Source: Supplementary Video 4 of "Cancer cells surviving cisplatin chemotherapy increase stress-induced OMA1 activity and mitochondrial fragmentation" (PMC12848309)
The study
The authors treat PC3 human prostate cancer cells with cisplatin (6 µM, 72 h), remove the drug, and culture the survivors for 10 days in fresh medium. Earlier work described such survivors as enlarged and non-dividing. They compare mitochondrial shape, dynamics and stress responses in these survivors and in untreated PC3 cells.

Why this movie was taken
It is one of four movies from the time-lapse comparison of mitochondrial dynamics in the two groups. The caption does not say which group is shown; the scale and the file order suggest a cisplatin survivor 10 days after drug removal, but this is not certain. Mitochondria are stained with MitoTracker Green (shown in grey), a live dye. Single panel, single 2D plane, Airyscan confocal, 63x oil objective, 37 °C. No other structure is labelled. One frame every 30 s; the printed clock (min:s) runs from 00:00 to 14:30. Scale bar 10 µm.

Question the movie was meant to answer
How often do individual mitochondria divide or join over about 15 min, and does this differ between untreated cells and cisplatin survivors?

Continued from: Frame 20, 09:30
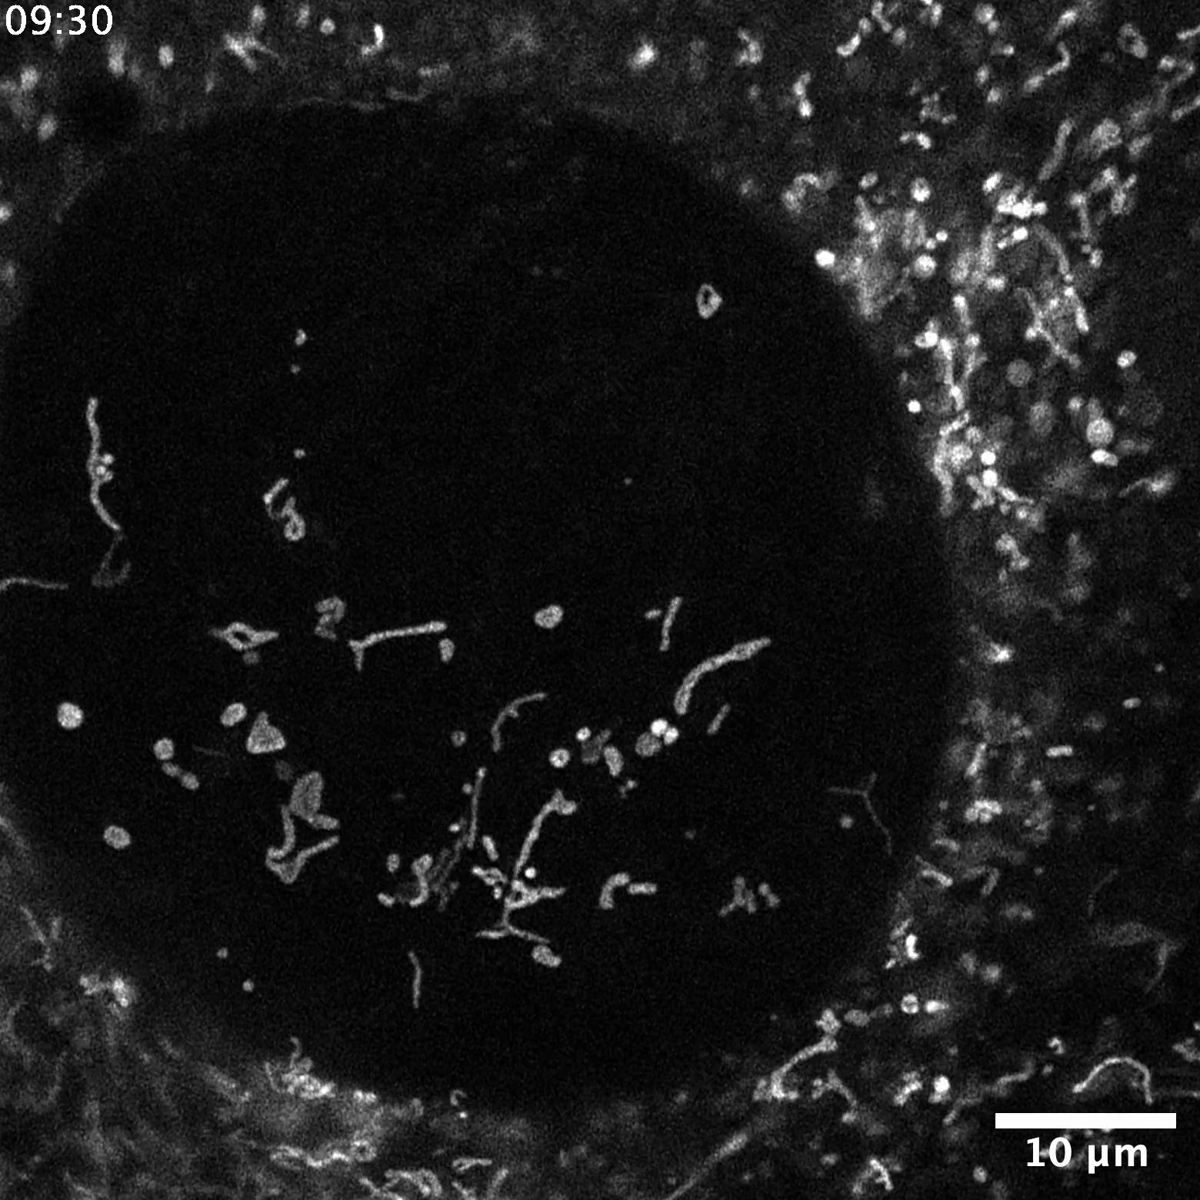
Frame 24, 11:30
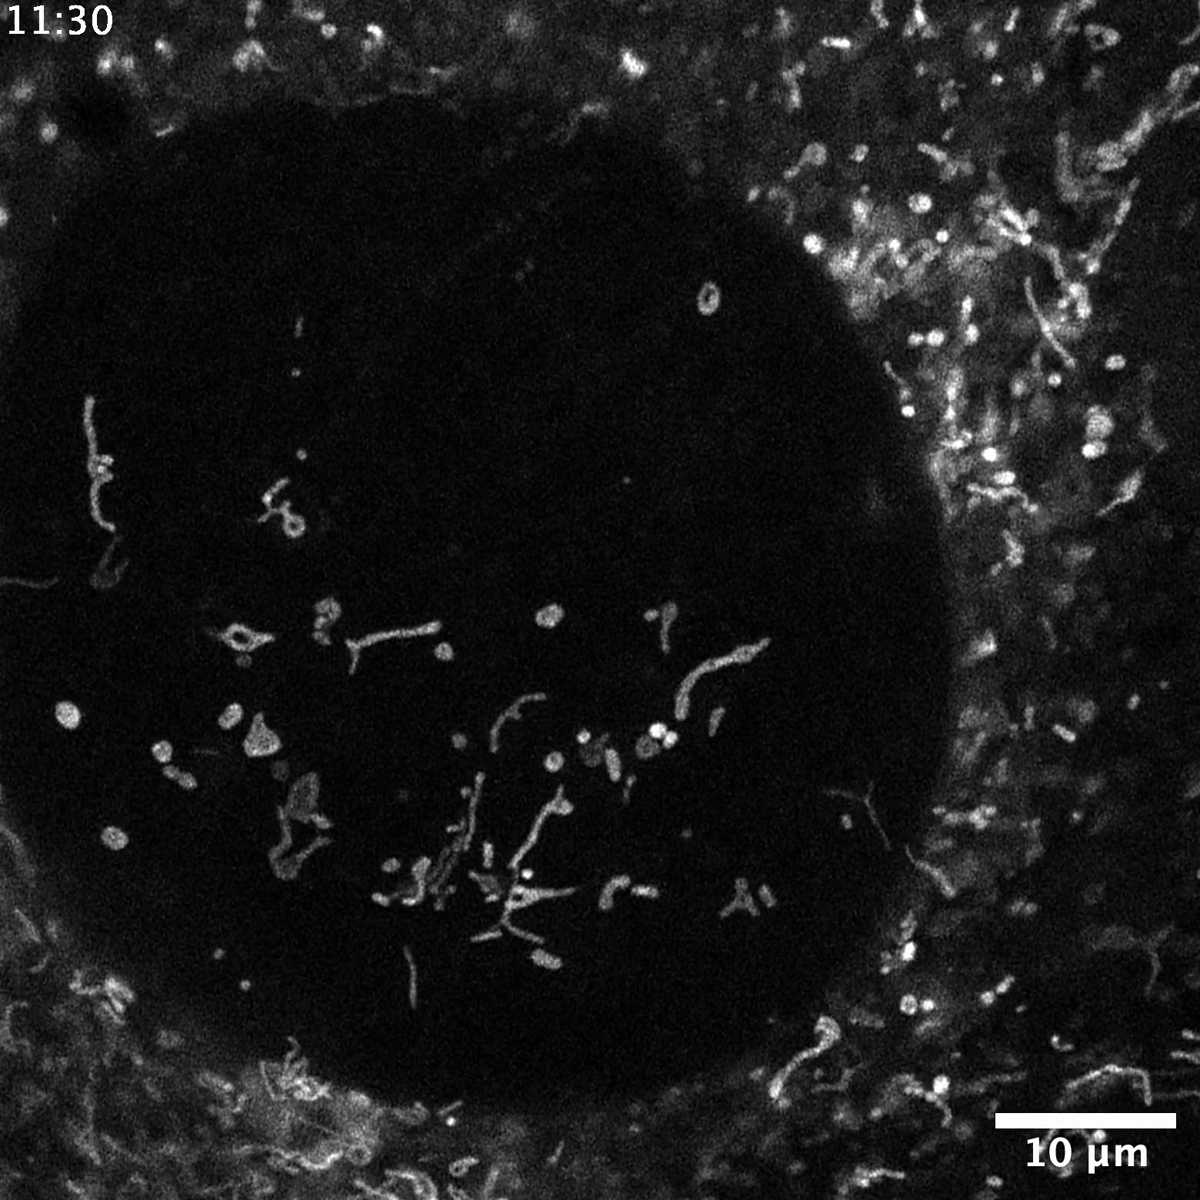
The swollen mitochondrion and the loop touching it keep fading side by side, to roughly half of their starting signal relative to their neighbours by 11:00. The base of the loop balloons into a pale sac, so swelling accompanies the loss of dye. The short stub on the swollen body stays bright, so it is probably a separate mitochondrion. A rod elsewhere over the nucleus starts to swell at one end at 11:30.

The cell also stretches and relaxes mitochondria in the thick cytoplasm. One sphere there carries a thin tail that lengthens to several micrometres by 10:30, then shortens as the body becomes spindle-shaped by 11:30. Motor pulling along microtubules followed by release would explain this, although tilt through the plane would too. Another sphere at the nuclear rim gains a thin strand from 10:30 onward.

The rod and dot over the upper nucleus are now about 2.5 µm apart. On the branched cluster, the oval has separated from the lower arm, so several minutes of contact produced no lasting fusion. The cluster's upper tubule has thinned near its base, but a dim strand still joins it to the body, so this is constriction or stretching rather than division.

The ring-shaped mitochondrion and most spheres last throughout, which favours stable shapes over frequent remodelling.

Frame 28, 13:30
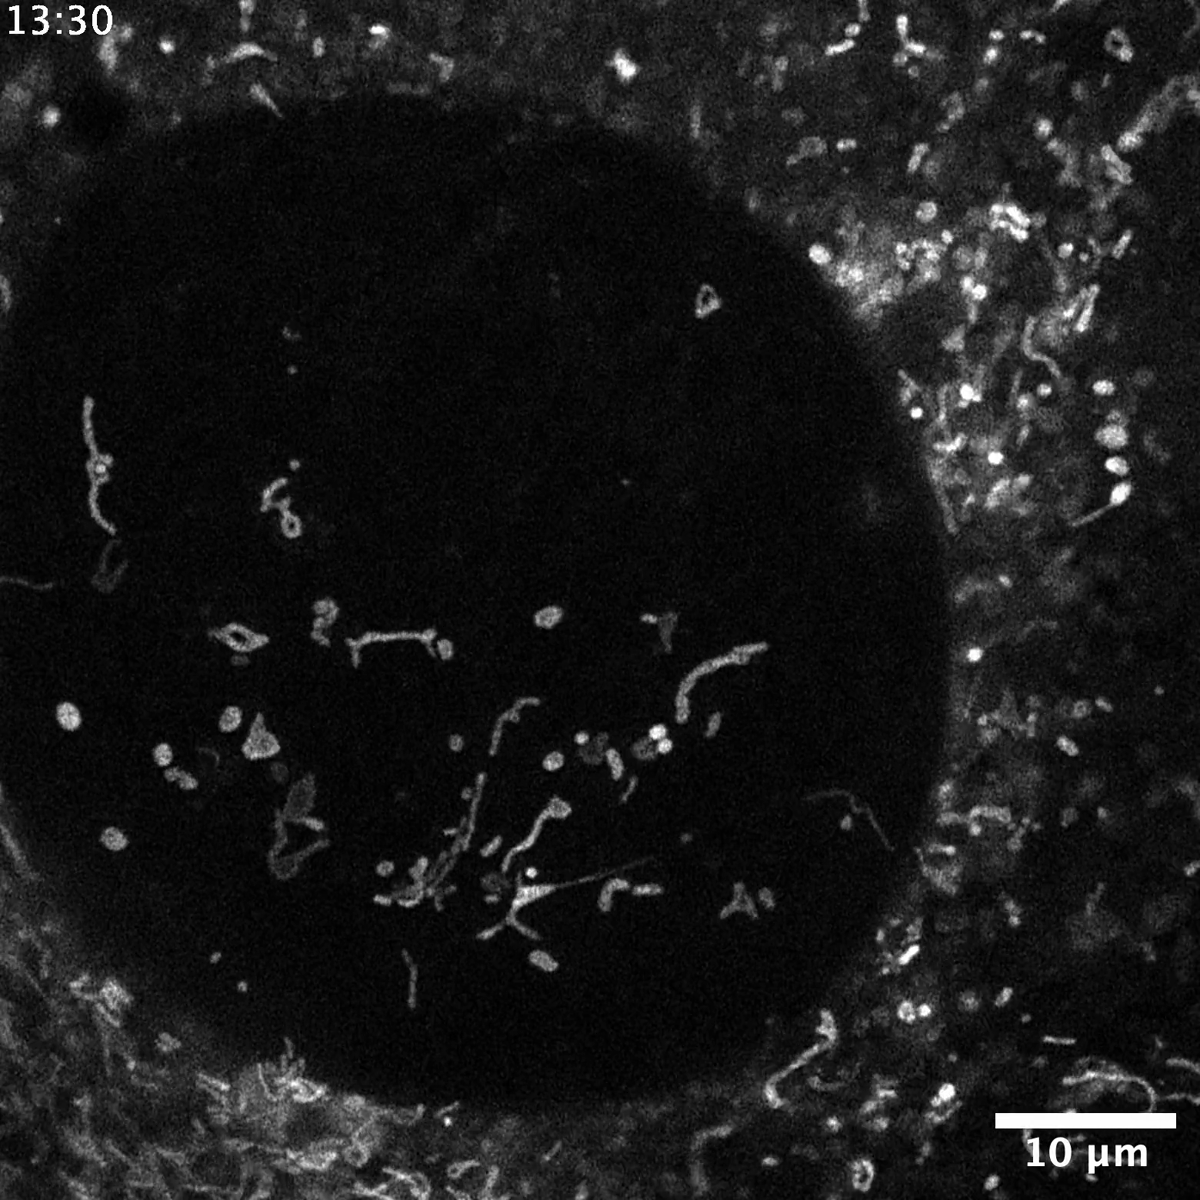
The cell draws a long, thin tubule out of the branched cluster over the presumed nucleus. Its triangular body had a short pointed arm at 11:30; by 13:30 this has become a strand about 6–7 µm long, passing close to a hooked neighbour without clearly joining it. The hole in the body fills in as the strand starts, as if the loop were pulled shut. The tip advances about 4 µm in 2 min over several frames, which favours pulling, probably by kinesin along a microtubule, over a sudden tilt into the plane. Such tubules give mitochondria reach toward new partners.

The dim bridge at the base of the cluster's upper tubule breaks between 12:30 and 13:00 and is still open at 13:30, a new fission candidate, although a thin bridge could lie out of focus. The cluster's former side arm has meanwhile rounded into a pale, ring-like body. A rod elsewhere swells and fades while the dot beside it stays bright, which shows that these two are not continuous.

The horizontal tubule again touches the sphere it parted from earlier, now with a forked tip. Repeated contact makes a simple touch or transient exchange more plausible than a single fission there.

In the thick cytoplasm, the tailed sphere re-extends its tail by several micrometres, so its stretching is reversible. The two faint tubules remain separate.

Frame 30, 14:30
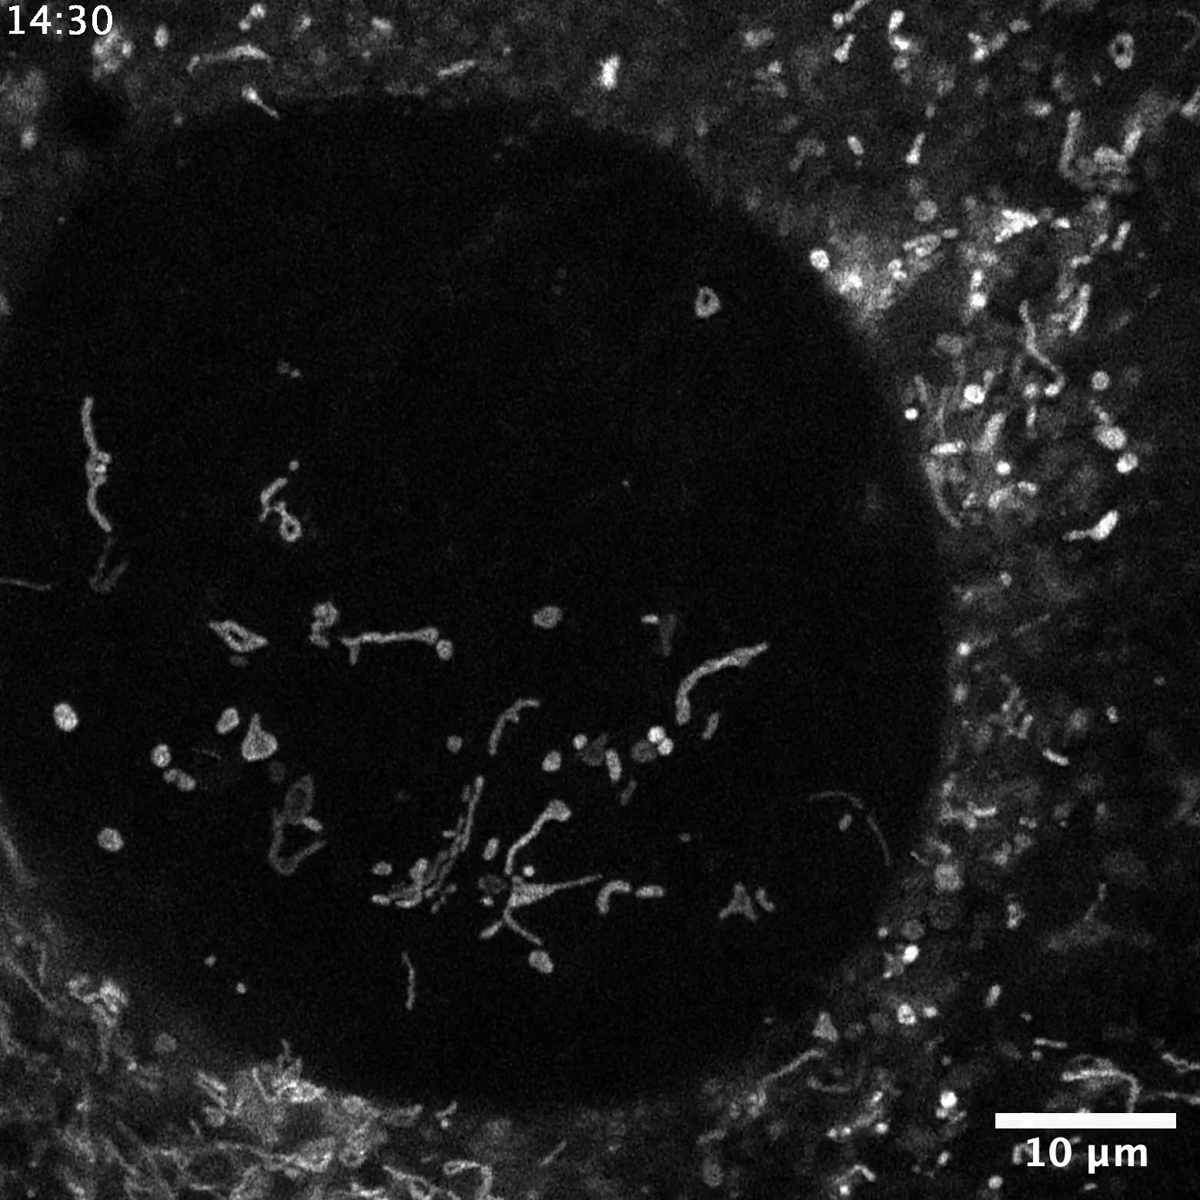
The cell lets its stretched mitochondria recoil. The strand drawn from the branched cluster stays about 7 µm long until 14:00, then shortens to about 4 µm by 14:30. Loss of motor pulling with membrane tension would explain this, although its tip could have tilted out of plane. In the thick cytoplasm, the tailed mitochondrion's body moves about 2 µm toward its nearly fixed tail tip, as if the tip were anchored, while neighbouring spheres shift less.

One fission candidate weakens: the cluster's upper tubule again reaches its triangular body, so the gap may have been a thin bridge or a reversible separation. A pale, widened body now lies beside the dot over the upper nucleus. It may be the rod that left the dot, returning swollen and faded, so those two can still meet.

None of the mitochondria I saw fade clearly over the nucleus has brightened again. The hooked segment, the swollen body and the loop end at about a quarter to a third of their starting signal relative to stable neighbours, which favours lasting damage or loss over a brief flicker.

Over 14.5 min, the early side-arm separation remains the best fission candidate, and no fusion is proven. Most mitochondria over the presumed nucleus persist, so readable events are rare here; whether rarer than in untreated cells needs a matched count.

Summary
This probable cisplatin survivor keeps a mixed mitochondrial population around a presumed nucleus about 50 µm across. Tubules, branched clusters, rings and spheres coexist from 00:00 to 14:30, so the cell neither fragments the population nor joins it into one network. In mammalian cells, Drp1 divides mitochondria, mitofusins and OPA1 join them, and microtubule motors move and stretch them. A branched cluster was slowly taken apart here: it released a side arm between 00:30 and 01:00 and lost two further arms and a bead by 07:30. A terminal bulb parted from a tubule at the nuclear rim between 02:30 and 03:00. Other partings reversed, and stretching did too: the cluster's strand reached about 7 µm by 13:30 and shortened at 14:30. Meanwhile single mitochondria faded and often swelled, one after another, while neighbours stayed bright: a hooked segment from 03:30, a swollen body and the loop touching it from about 08:30, and a rod from 11:30. Mitochondria in the thick cytoplasm rearranged every 30 s.

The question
The movie answers the question only partly. Among the readable mitochondria over the nucleus, I found one well-supported fission candidate (00:30–01:00, apart to the end), a few weaker ones, including the cluster's other arms and the rim bulb, and no proven fusion in 14.5 min. The best hint of joining is the loop and swollen body that touched by 08:30 and then faded together; the cluster's lower arm held a sphere from 05:30 for several minutes, then let go. In HeLa cells a fusion and the next fission can be under a minute apart [PMC3359327], so one frame per 30 s misses some. The thick cytoplasm, where most mitochondria lie, is unreadable in one plane. Videos 1 and 2 show much smaller cells, with presumed nuclei under 20 µm, and Video 3 another giant cell, which supports the survivor reading. Event rates were not compared between them.

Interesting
Mitochondria over the nucleus mostly hold position, while those beside it move constantly. Sparse microtubules or tethering to the nuclear envelope could explain this. I am confident of the contrast but not its cause, and focal movement exaggerates it. Fast z-stacks with tubulin and nuclear-envelope labels would test it.

Mitochondria over the nucleus also shift together, by about 2 µm near its lower margin but by about 0.5 µm at the ring near its top. This would fit slow nuclear rotation or cytoplasmic flow. I am moderately sure of the pattern, though stage drift may contribute. A DNA label, a fixed reference and dynein inhibition would help.

Fading falls to a quarter or a third in some units, with sharp borders, no clear recovery and often swelling. That uneven loss rules out uniform bleaching and suggests many separate compartments. Depolarized hepatocyte mitochondria kept MitoTracker Green [PMC9460511], so membrane damage is a guess, perhaps from imaging light or drug-related stress. Potential and ROS probes, lower light doses and both groups would test this.

